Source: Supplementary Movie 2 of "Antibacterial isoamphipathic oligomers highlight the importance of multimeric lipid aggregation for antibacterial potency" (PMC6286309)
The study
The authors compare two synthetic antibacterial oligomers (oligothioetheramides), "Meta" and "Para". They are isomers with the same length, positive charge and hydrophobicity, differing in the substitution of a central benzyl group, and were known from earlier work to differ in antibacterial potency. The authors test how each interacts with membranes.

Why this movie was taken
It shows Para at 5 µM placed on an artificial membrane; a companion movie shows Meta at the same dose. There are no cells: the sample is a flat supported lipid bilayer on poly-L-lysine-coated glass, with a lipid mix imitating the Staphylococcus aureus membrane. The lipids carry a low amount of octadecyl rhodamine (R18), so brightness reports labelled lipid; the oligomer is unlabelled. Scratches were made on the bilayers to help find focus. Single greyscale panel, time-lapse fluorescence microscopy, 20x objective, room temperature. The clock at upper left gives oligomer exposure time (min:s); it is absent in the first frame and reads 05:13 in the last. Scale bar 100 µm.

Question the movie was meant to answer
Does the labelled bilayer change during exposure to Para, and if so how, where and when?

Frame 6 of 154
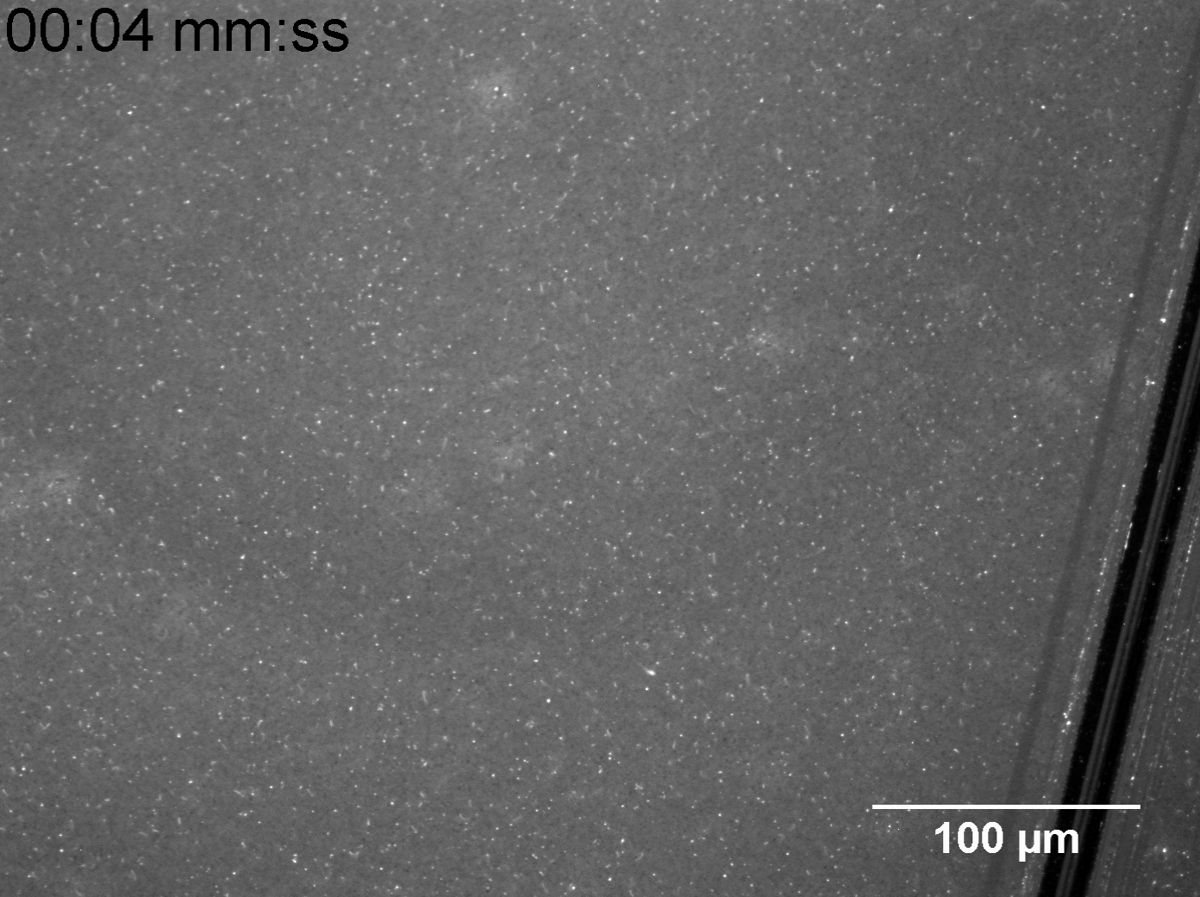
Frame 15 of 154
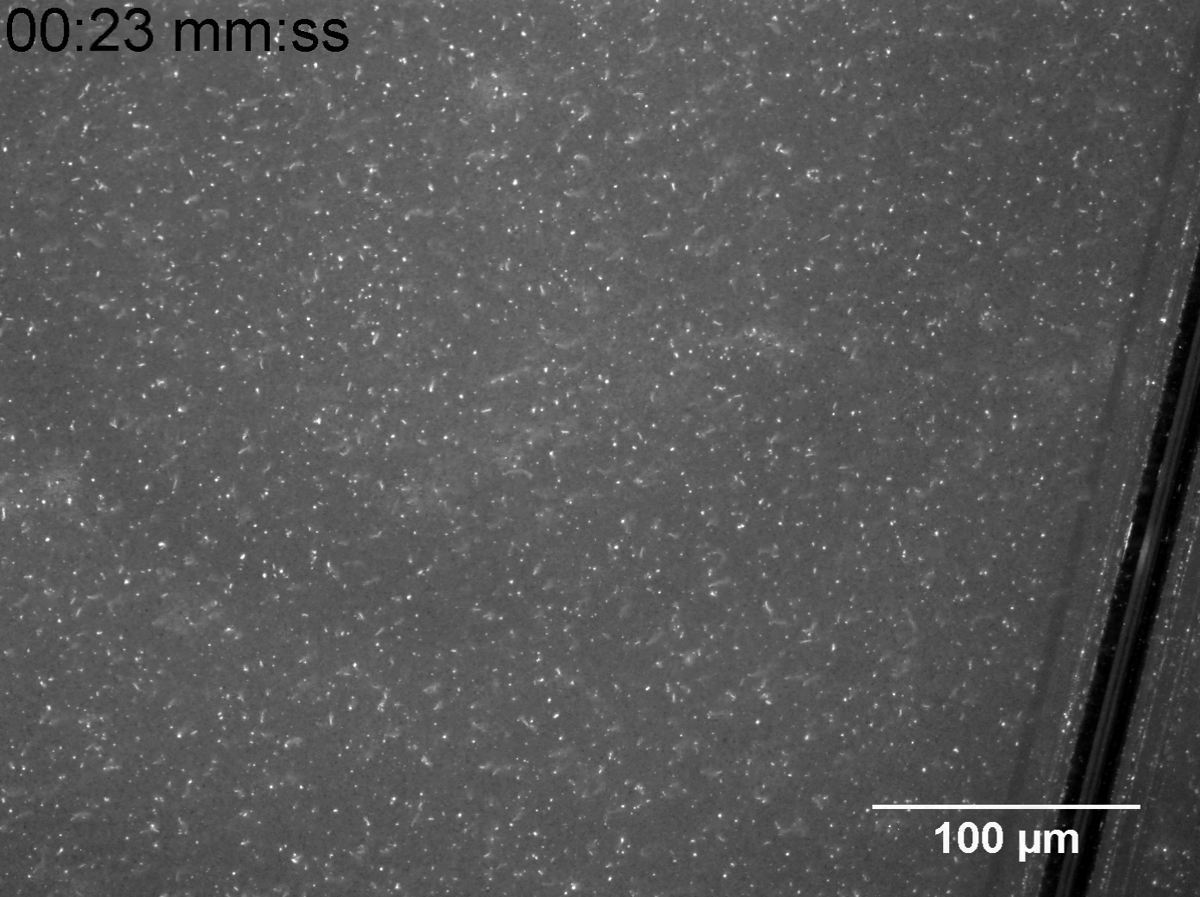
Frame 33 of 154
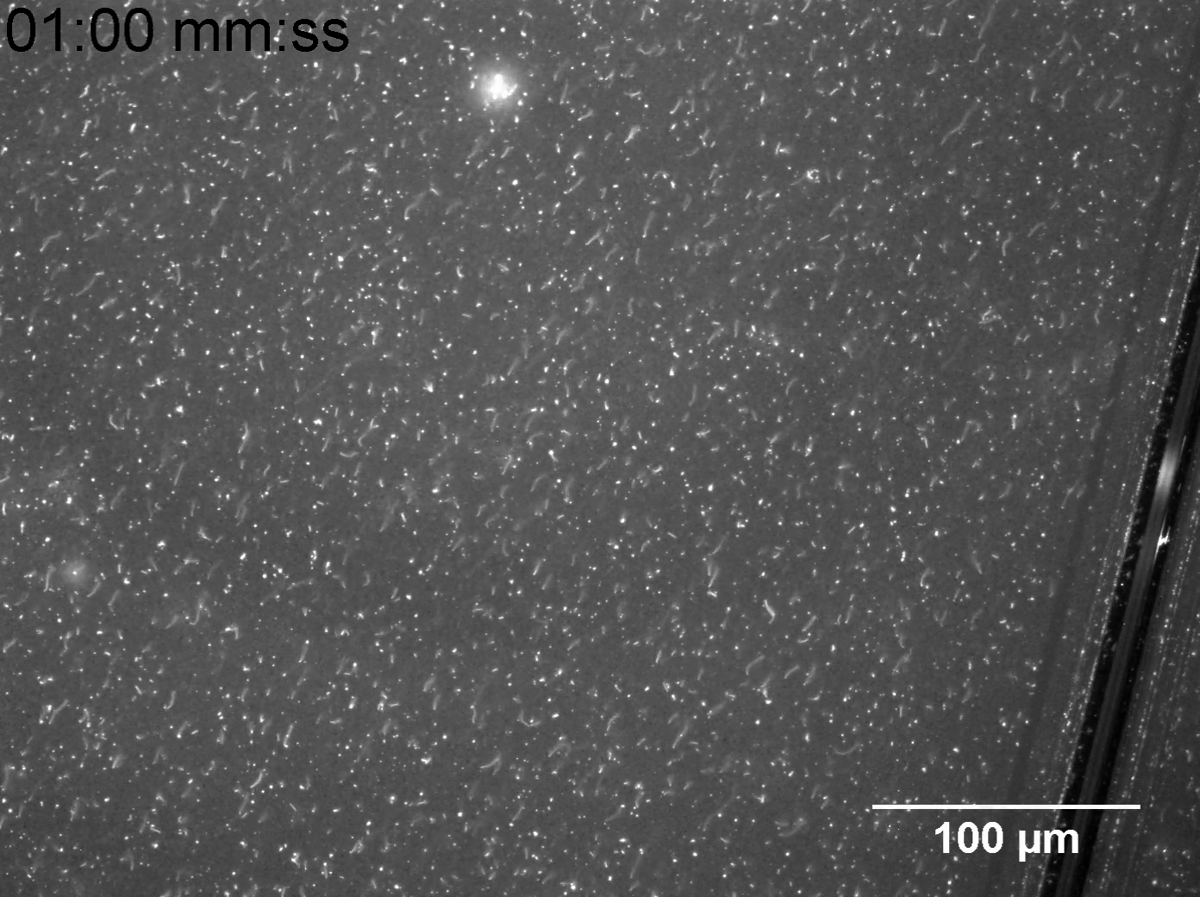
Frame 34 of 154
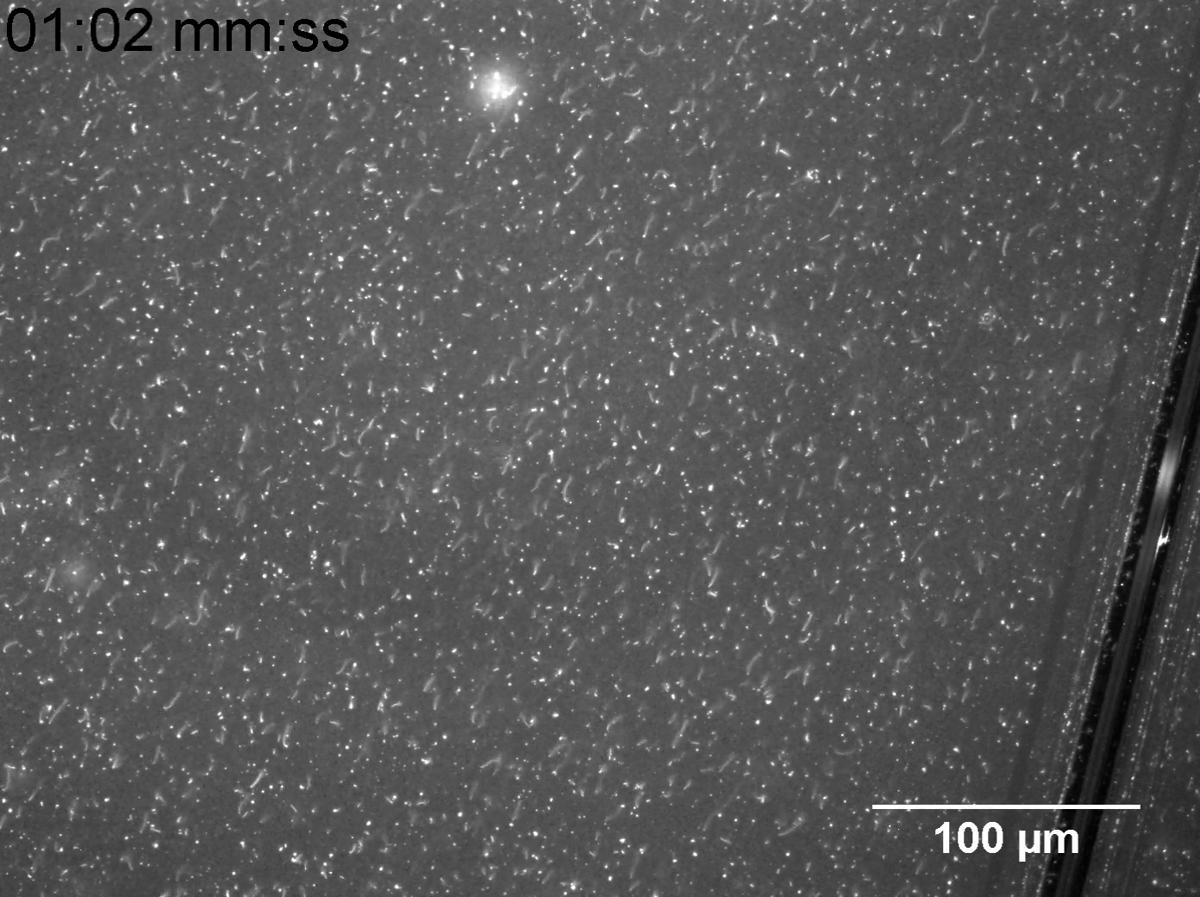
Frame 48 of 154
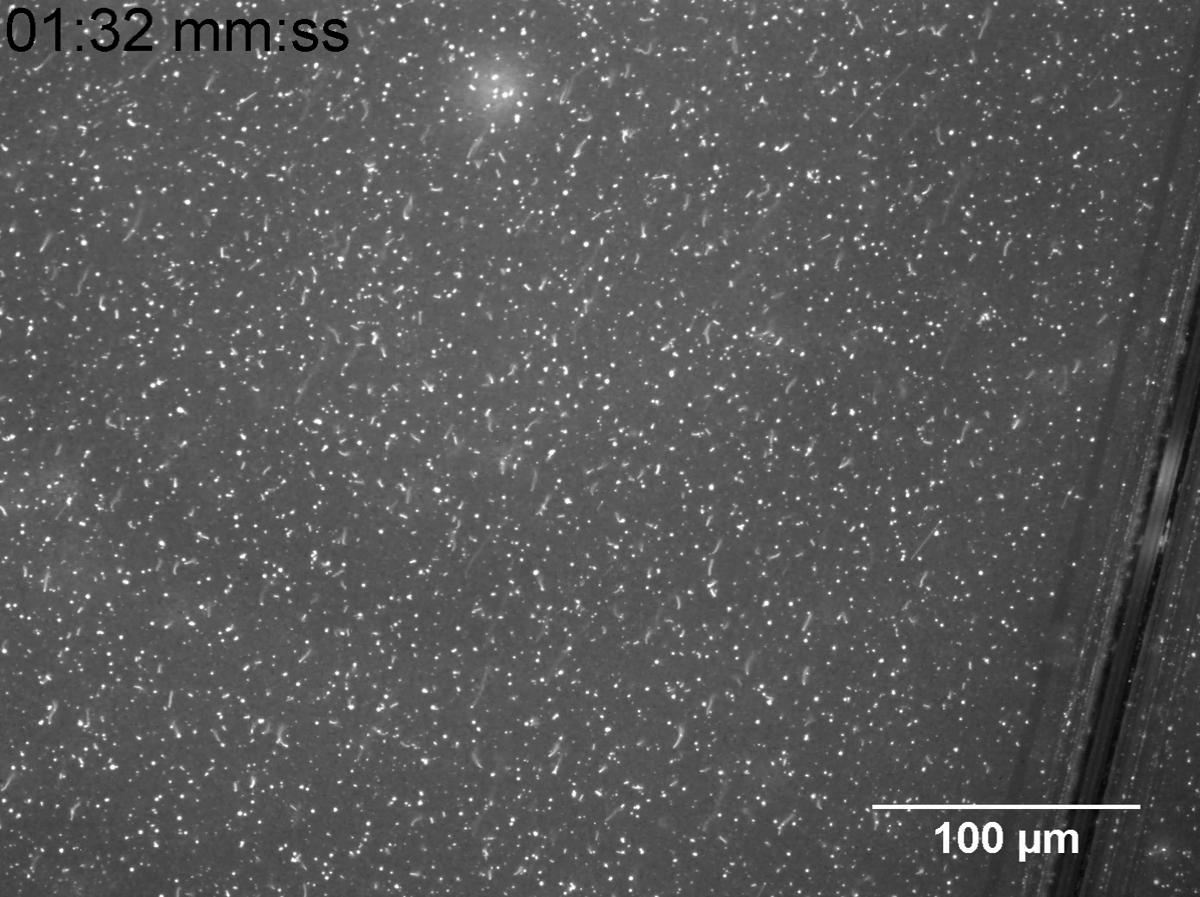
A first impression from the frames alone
Tubulation is transient: tubules lengthen for about a minute, then give way to fixed compact puncta. Seen: puncta and short threads appear by 00:04 and lengthen to about 15-20 µm by about 01:00. From about 01:10 threads dwindle while round puncta dominate (clear by 01:32), and the puncta keep their sites to 05:13. Established: one-sided insertion of an amphiphile can drive outward curvature, and equilibration across the bilayer can remove that drive. Inference: Para may first expand only the exposed leaflet and later cross over or cluster lipid, so tubes retract or coil. The reversal happens while Para is presumably still present, so more exposure does not simply give more tubules.

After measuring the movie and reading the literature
Lipid threads collapse, often abruptly, into dots
After an antibacterial oligomer is added, fluorescent threads grow out of an artificial bacterial membrane for about a minute, and then, one by one, most of them collapse, about half within roughly four seconds, into a dot near one end that stays on the membrane.

When Para reaches the labelled bilayer, dots and short threads appear at once. The first reader saw threads lengthen for about a minute and then give way to fixed dots. That is confirmed: threads rise from 31 to 262 by about 00:56 and fall to about 100 by frame 76, while dots rise from 770 to about 1,350. Two corrections apply. Only the longest threads exceed 15 µm (90th percentile 11 µm). Dots were always the majority, with a third of final sites filled at 00:04, so threads feed only part of the final pattern.

I then followed single threads. In Para 77 of 97 became compact, and in 71 of the 77 the dot lay close to one thread end. On median they did not shorten beforehand. Many swing about a fixed foot and then become a bright dot between one frame and the next, about two seconds. This is not universal: 30 of 77 took one frame, 39 at most two, and 26 more than five. Some slow cases are focus or tracking errors; others look real. Collapse times are scattered, without a spatial trend.

Both companion movies show the same order of events. With Texas Red, threads peak near 00:57 and nearly vanish. With Meta they persist for about four minutes; 37 of 154 had collapsed by the end, 31 of them within two frames. The source's Meta image at 10 minutes, from the same field, shows mostly dots and few rods, as continued collapse would give.

Light is largely kept in place, although saturation limits that measure, and small dots stay sharp during the main decline. Tilting, bleaching and display scaling are therefore unlikely, though no z-stack exists. Loss of flow coincides with collapse in Para but not in Meta. Some threads may be shed, notably with Texas Red.

The best reading is a metastable anchored lipid protrusion that folds or retracts onto the surface, often through a sudden local event. The cause is untested. Crossing of oligomer to the other leaflet might set a threshold; as a smooth process alone it does not fit the sudden cases. No buffer-only movie shows what happens without oligomer.

The paper mentions metastable "worms" in one clause, as a way for aggregates to leave the membrane, and plots only number and size. Here most tracked Para worms end as dots on the surface. Tubules turning into spherical caps are known on lysolipid-treated bilayers after lowering salt, so this is a new case of a known kind. The longer thread life with the weaker isomer is the best lead, from one movie each.

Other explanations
1. Tilting out of focus, threads persisting: 0.07. Against: about 96% of disc flux kept, a compact dot appears and lasts, small-dot width is 2.76 px throughout frames 16-51. For: widths grow to 4.4 px near frame 100, so late slow events are unreliable; no z-stack.
2. End of injection flow lets threads recoil: 0.15 as main cause. For: in Movie 2 alignment of long threads falls from 0.70 (frame 31) to 0.06 (frame 81) as threads collapse. Against: Meta threads collapse while alignment is 0.84-0.76; some Para threads swing freely for many frames before collapsing. Flow may still hasten it.
3. Shedding into bulk, as the paper words it: 0.1 as main fate. For: 29% of Texas Red threads leave no object; Meta disc flux falls 13%, though saturation contributes. Against: 77 of 97 Para threads end as a dot on the surface; that tracker could jump to a neighbouring dot, so shedding is not excluded for single threads.
4. Bleaching, display scaling, threshold loss: 0.03. A display step occurs at frames 5-6 and slow drifts later; these are global, whereas neighbours collapse at different times.
5. Gradual leaflet equilibration (first reader): untested; 0.2 as contributor.

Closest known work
Nearest, opened: PMC5979495, a review. It describes Giger et al.: lysolipid (LPC) makes elongated tubules on a supported bilayer, which turn into spherical caps when ionic strength is lowered; Staykova et al.: spherical or tubular protrusions depending on strain; and Yoon et al.: fatty acid tubules versus monoglyceride buds, explained by translocation rate. Same: tube-to-compact change on supported bilayers. Left as new: it occurs without a known change of medium, thread by thread, with a cationic oligomer, near the thread end, often within 2-4 s, at different speeds for two isomers.
PMC8537239 (opened): simulated temporin tubules, citing Domanov & Kinnunen 2006 and a 2015 Soft Matter paper on peptide tubules; originals not read (PMC1630472 was a guessed id and not available), so earlier descriptions of retraction there cannot be excluded.
PMC1790702 (opened): basic peptides tubulate giant vesicles; no thread-to-dot step in passages read.
PMC9626702 (opened): bulk QCM-D of tubulation versus budding.
PMC13217610 (opened): bilamellar patches retract into tubes on cooling.

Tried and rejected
Script in a check printed nothing and was rewritten as a check. The claim that every thread snaps in one frame: rejected by a check. Event alignment of a check: kept only as illustration because it is selection-biased. Offset along the thread axis put dots at a median 0.40 of half-length in Para, apparently against an end anchor; the loose set included short and mis-segmented threads, and direct distance to the thread end in the stricter set gave 71 of 77 near an end. Spatial wave: none (p = 0.31 and 0.12). Defocus as main cause: not supported for frames 16-61. Flow loss as sole cause: not supported by Meta. Overlap fate test: weak in crowded fields, and in Meta barely above chance by frame 150 (41% against 34%). Most dots arising from threads: rejected. Ten literature searches found no report of this collapse; several likely originals are not in the open collection.

